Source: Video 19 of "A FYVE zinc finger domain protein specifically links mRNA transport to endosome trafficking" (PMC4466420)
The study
The authors work with the corn smut fungus Ustilago maydis, strain AB33, in which hyphal growth is switched on by changing the nitrogen source. They delete or alter the gene for Upa1, a protein with a predicted lipid-binding FYVE domain and a PAM2 motif, and test what it does in hyphal growth and in intracellular transport along microtubules.

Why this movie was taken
It shows a living hypha with upa1 deleted (upa1Δ); a companion movie shows the same marker with upa1 intact. The cell expresses Pab1-Gfp, the poly(A)-binding protein fused to green fluorescent protein, used as a marker for mRNA. Single panel, one hypha, fluorescence shown inverted (darker means more Gfp signal). 150 frames, 150 ms exposure each; the printed clock, in seconds, runs from 0 to 22.35. Scale bar 10 µm. The paper does not say which structures are visible in these frames.

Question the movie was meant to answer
How is Pab1-Gfp distributed in a hypha without Upa1, and what movement, if any, does its signal show?

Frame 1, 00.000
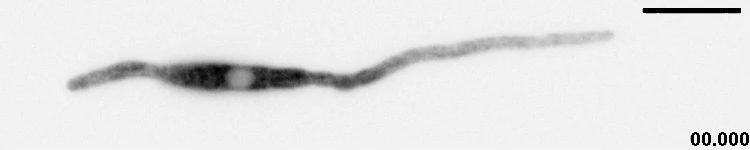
This is one Ustilago maydis hypha, in which Pab1-Gfp bound to poly(A) tails should report cytoplasmic mRNA, along with any unbound Pab1. In wild-type hyphae, other work shows that mRNAs bound by Rrm4 and Pab1 ride on early endosomes, which kinesin-3 and dynein shuttle along microtubules, helping to spread mRNA and sustain growth from one pole. Upa1 could link the two, its FYVE domain binding endosomal PI3P and its PAM2 motif binding Pab1. Deleting it asks whether Pab1 still travels.

The cell has extended from both ends of its swollen body, with a short outgrowth at one end and a long filament at the other. Bipolar growth is typical when microtubule transport is impaired, though one cell cannot establish that here. Pab1-Gfp fills the cytoplasm and is strongest in the body, partly because the body is thicker. It also fades along the long filament, where width changes little, so Pab1 is probably less concentrated toward that far end. A round region about 2.5 µm wide largely excludes it, most likely the nucleus, though a vacuole is possible. The body is mottled, probably by organelles displacing cytoplasm, and no distinct particles stand out in the filament. Movement cannot be judged from one frame.

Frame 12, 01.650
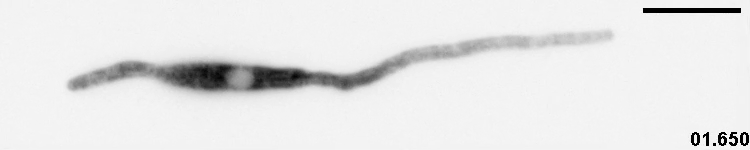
Pab1 shows no directed transport in this upa1Δ hypha over these 1.65 s. In wild-type hyphae, endosomes carrying mRNA move at roughly 2 µm/s, so one should cover about 3 µm in this time and appear as a distinct spot shifting steadily along the filament. Here, no spot can be followed in either outgrowth, and the Pab1-Gfp signal stays smooth. That fits Pab1 that is mostly unattached to moving endosomes, though it says nothing about whether the endosomes themselves still move, and a faint particle could be hidden by the cytoplasmic pool.

The decline in Pab1 toward the far end of the long filament also persists. This is expected whether or not transport works, because diffusion would need minutes or longer to even out some 30 µm. In the body, the fine mottling shifts slightly around the stationary Pab1-poor compartment, probably from small organelle movements, but barely more than image noise.

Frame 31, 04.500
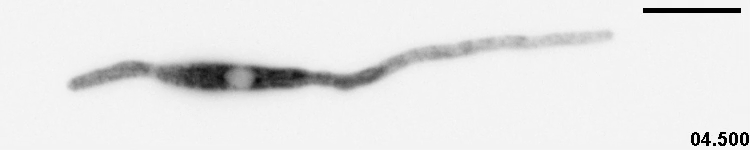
The Pab1-poor compartment, probably the nucleus, changes shape for the first time while Pab1 still shows no sustained directed transport in this upa1Δ hypha. At about 2.2–3 s its side facing the long filament draws out to a blunt point, then rounds off again by 4.5 s, with its centre nearly fixed. A weak local force is the likely cause, either microtubules tugging on a nucleus or neighbouring organelles pressing on it. Its remaining grey signal probably comes partly from cytoplasm above and below it.

Over these 2.85 s an endosome at the wild-type speed of about 2 µm/s would cover nearly 6 µm, yet no Pab1-Gfp spot makes such a run. One faint grain in the long filament seems to shift under 2 µm toward the tip at about 2.3–3.3 s, but it is too weak to tell from noise. Most Pab1 and its mRNAs are probably diffusing, and in a nearly uniform pool their exchange leaves no visible trace. The whole cell has dimmed together by roughly 7–10%, most simply photobleaching, not Pab1 loss.

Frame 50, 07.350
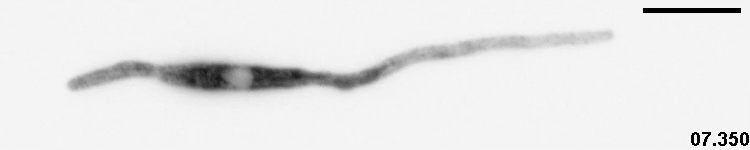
A little Pab1 is now carried directionally even without Upa1. From about 5.9 s a faint Pab1-Gfp spot leaves a point some 8 µm behind the tip of the long filament and moves toward the body, covering nearly 2 µm by 7.35 s at about 1.3 µm/s. Steady one-way movement at this rate suits a motor-driven carrier, probably an early endosome, rather than diffusion. The spot is only about a tenth brighter than the surrounding pool, so little Pab1 is aboard. In the short outgrowth another faint spot stays put, shifts about 1.5–2 µm toward the body at about 5.3–6.6 s, then stalls, more like a short restrained run than long-range transport. Nearly all Pab1 remains diffuse.

Meanwhile the Pab1-poor compartment, probably the nucleus, is deformed on its other side. It tapers from about 6.0 s toward the short outgrowth, and the pointed side persists to 7.35 s while its centre barely moves, suggesting a real shape change rather than flicker. Microtubules and dynein can tug on fungal nuclei through the spindle pole body, but neighbouring organelles could also push, and a vacuole could deform too.

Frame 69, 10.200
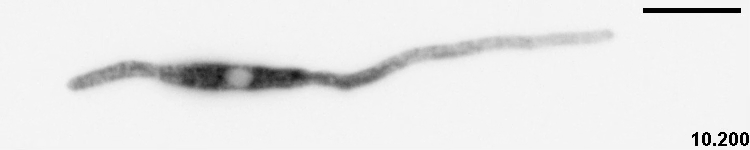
The faint Pab1-carrying spot in the long filament keeps running toward the body, now faster, at about 2.2 µm/s, until it is lost near 9.9 s. Since about 5.9 s it has covered roughly 7 µm, the distance and speed of a processive endosome in wild-type hyphae. No motor or endosome is labelled, so the carrier is inferred. Pab1 can therefore still board a moving carrier without Upa1, but the spot stays only about a tenth above the pool, and everywhere else in both outgrowths Pab1 looks diffuse. Weak loading on few carriers, rather than a complete block, fits this cell best.

The Pab1-poor compartment, probably the nucleus, relaxes toward a round shape. Its side facing the short outgrowth is still drawn to a point at first, then blunts gradually, and by 10.2 s the outline is nearly round. Recovery within seconds, with the centre almost fixed, suits a membrane-bound body springing back once a weak local force eases. A small Pab1-rich patch beside it stays roughly in place for over a second, more like cytoplasm trapped between organelles than cargo.

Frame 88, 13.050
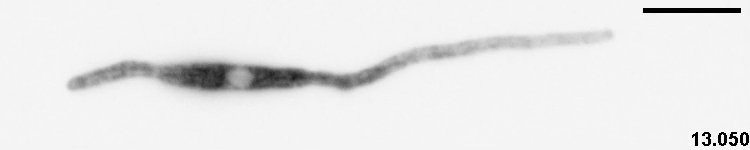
The Pab1-poor compartment, probably the nucleus, is being gently deformed again, this time on its side facing the long filament. From about 10.8 s that side narrows to a blunt point, mainly because one corner retreats by about 0.2 µm while the point itself stays put, so neighbouring cytoplasm or an organelle may be pressing in on that flank. The corner has largely recovered by 13.05 s, though the side is still slightly pointed and the centre nearly fixed. With the earlier taper toward the short outgrowth, this suggests weak, fluctuating forces from different directions rather than one sustained pull. Microtubules tugging on a nucleus remain possible; Pab1 cannot distinguish them.

Pab1 makes no further clear run in either outgrowth in this interval, so carriers bearing visible Pab1 are infrequent. By now, 13 s into the movie, an endosome moving at the wild-type speed could have covered most of the roughly 30 µm long filament, so frequent, strongly Pab1-loaded traffic is unlikely here. The decline in Pab1 toward the far end is also unchanged, as expected for a pool exchanging slowly by diffusion.

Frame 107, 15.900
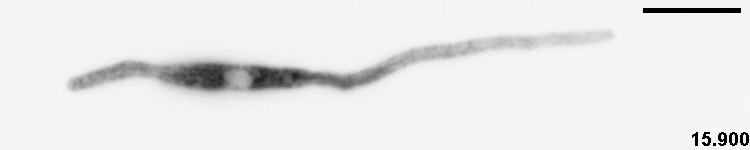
A small organelle probably presses on the Pab1-poor compartment, which shifts its outline toward the opposite flank. On the side facing the long filament, a smaller Pab1-poor patch becomes clearer from about 13.5 s and lies against the compartment's edge by 15.0–15.9 s. Over the same seconds the compartment's edge beside the patch retreats by about 0.2 µm, while its corner on the other flank moves outward by a similar amount. The match in place and time favours jostling by a neighbour such as a small vacuole, although the patch may only have come into focus and microtubule pulling remains possible.

A second stretch of directed Pab1 movement is probably present. From about 14.6 s, faint streaks of Pab1-Gfp at the base of the long filament advance toward the body at roughly 2.5 µm/s, covering about 3.5 µm by 15.9 s. They are fainter than the earlier run, near the limit of what stands out from the pool, but share its direction and endosome-like speed. Elsewhere in both outgrowths Pab1 stays diffuse, and its decline toward the far end persists.

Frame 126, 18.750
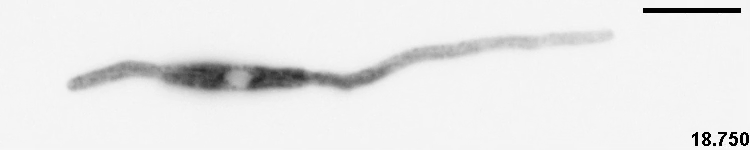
Faint Pab1 streaks at the base of the long filament probably continue into the body until about 16.8 s, at roughly 2.5 µm/s, and no further run can be followed in either outgrowth after that. The movement is weak, but together with the earlier run it suggests that a few carriers still bring a little Pab1 toward the body while most Pab1 stays in the diffuse pool.

The Pab1-poor compartment, probably the nucleus, changes shape once more. From about 17.4 s it narrows toward one flank of the cell and stays broader toward the other, still in place at 18.75 s with its centre nearly fixed. Its broad corner lies beside the small Pab1-poor patch noted earlier, so a neighbouring organelle may be shaping it, although the two could simply blur together at this resolution, and a microtubule pull remains possible. Pab1-rich cytoplasm beside the narrow part becomes compact, then spreads again without leaving, more like cytoplasm squeezed between organelles than mRNA cargo. The persistent decline of Pab1 toward the far end fits a pool exchanging slowly by diffusion.

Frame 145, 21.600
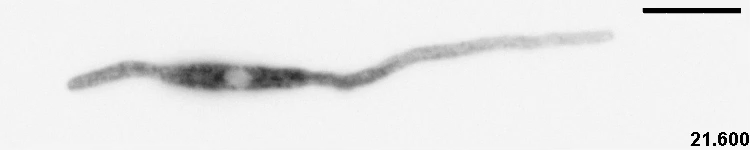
The Pab1-poor compartment, probably the nucleus, is pushed or pulled out of round once more and then mostly relaxes. Its narrowing toward one flank is lost early in the interval, and from about 19.65 s the side facing the long filament forms a blunt point. That point lasts about a second and softens by 21.6 s, with the centre nearly fixed. The same side was pointed at 11–13 s, so force may recur there, through a microtubule attachment or a neighbouring organelle. The small Pab1-poor patch on that side could also blur into the outline and exaggerate the point.

Pab1 makes no clear run in either outgrowth in this interval, and its decline toward the far end remains. Over nearly 22 s, this cell's Pab1 behaves as a mostly diffuse pool with rare, faint runs, as expected if Upa1 helps couple Pab1 to endosomes. In the companion movie with Upa1 intact, by contrast, many distinct Pab1 spots run both ways throughout. Stalled endosomes are an unlikely explanation, because endosomes marked with Rab5a still shuttle in another upa1Δ hypha of this study.

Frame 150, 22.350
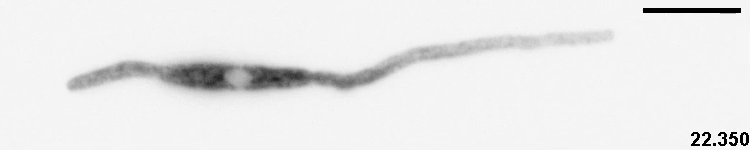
Nothing visibly changes in this last 0.75 s: Pab1 remains a diffuse cytoplasmic pool, and the Pab1-poor compartment, probably the nucleus, varies in outline no more than the flicker between neighbouring frames. An endosome at wild-type speed would move only about 1.5 µm in this time, so the interval adds little by itself.

Over the whole 22 s, Pab1-Gfp made only one clear long run, about 7 µm along the long filament toward the body, plus a few fainter or shorter movements, and the decline toward the far end persisted. This fits Upa1 helping to attach Pab1, and probably its mRNAs, to moving endosomes, with a little attachment surviving without it. One cell with one marker cannot show how much cargo too faint to see is hidden in the pool. Neither tip visibly advances, which says nothing about growth: hyphae extending roughly 10 µm per hour would gain less than 0.1 µm here.

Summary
In wild-type Ustilago hyphae, other work shows kinesin-3 and dynein moving early endosomes along microtubules, with mRNAs bound by Rrm4 and Pab1 aboard. Upa1 joins this cargo to its carrier: its FYVE domain anchors it to endosomes, a PAM2 motif binds Pab1, and two PAM2-like motifs bind Rrm4 (PMC9249222, PMC10688622). In this upa1Δ cell, Pab1-Gfp fills the cytoplasm from 0 to 22.35 s, strongest in the swollen body and weakening toward the far end of the long filament. Directed movement is rare and faint. One spot, only about a tenth brighter than the pool, runs some 7 µm along the long filament toward the body at about 5.9–9.9 s, speeding up from about 1.3 to 2.2 µm/s. Another shifts under 2 µm in the short outgrowth at about 5.3–6.6 s, and faint streaks probably run toward the body at the filament base at 14.6–16.8 s. The whole cell dims by roughly a fifth to a quarter, most simply photobleaching.

The body is not static. The Pab1-poor compartment, probably the nucleus, points toward the long filament at about 2.2–3 s, tapers toward the short outgrowth at about 6–7 s and rounds up by 10.2 s. It is pointed toward the long filament at 11–13 s, shifts toward one flank as a small Pab1-poor patch appears against its other side at 13.5–16 s, narrows toward one flank at 17.4–18.75 s, and briefly points toward the filament again from 19.65 s. Its centre stays nearly fixed, suggesting weak, fluctuating local forces.

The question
Without Upa1, Pab1-Gfp is distributed throughout the cytoplasm, largely excluded from one rounded compartment, with only rare, weakly loaded directed runs. The frames at 0, 4.5, 13.05, 18.75 and 22.35 s show the distribution persisting; the runs are visible only by following the signal along the filament over time. The companion movie with Upa1 intact differs strongly: many distinct Pab1 spots run both ways along the hypha throughout. So losing Upa1 goes with greatly reduced, not abolished, Pab1 transport, although this compares one cell with one cell, and cargo less than about a tenth above the pool could be missed. Stalled endosomes are an unlikely cause, because endosomes marked with Rab5a still shuttle in another upa1Δ hypha of this study. Poor attachment of Rrm4 and Pab1 to moving endosomes fits better, and some Rrm4 still moves in a further upa1Δ hypha, which could account for the residual runs. An endosome marker in the same cell as Pab1 would settle it.

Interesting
First, Pab1 declines toward the far end of the long filament, about fivefold from base to tip while the width hardly changes. Poor delivery without endosomal transport could cause this, but so could more excluding organelles or a difference in focus. I am confident of the decline, not of its cause. Dividing Pab1-Gfp by free RFP in z-stacks, with and without Upa1, and probing poly(A) RNA would test it.

Second, the clear Pab1 run, the short outgrowth shift and the probable streaks all head toward the body. This could reflect dynein-driven return, or chance with so few events. I am confident of the 7 µm run, less so of the others. Counting runs by direction in many upa1Δ cells, and repeating without Rrm4, would test whether residual Rrm4 carries them.

Third, the Pab1-poor compartment repeatedly deforms and recovers. Microtubule pulling on a nucleus or jostling by neighbouring organelles could explain this; the patch that appears beside it as its outline shifts favours jostling at that moment. I am moderately sure the larger changes are real, but unsure of the compartment's identity. Nuclear-envelope and vacuole markers would identify it; a microtubule marker and benomyl would test the force. The cell also has outgrowths at both ends, as reported for upa1Δ strains (PMC9249222), though one cell cannot establish a phenotype.

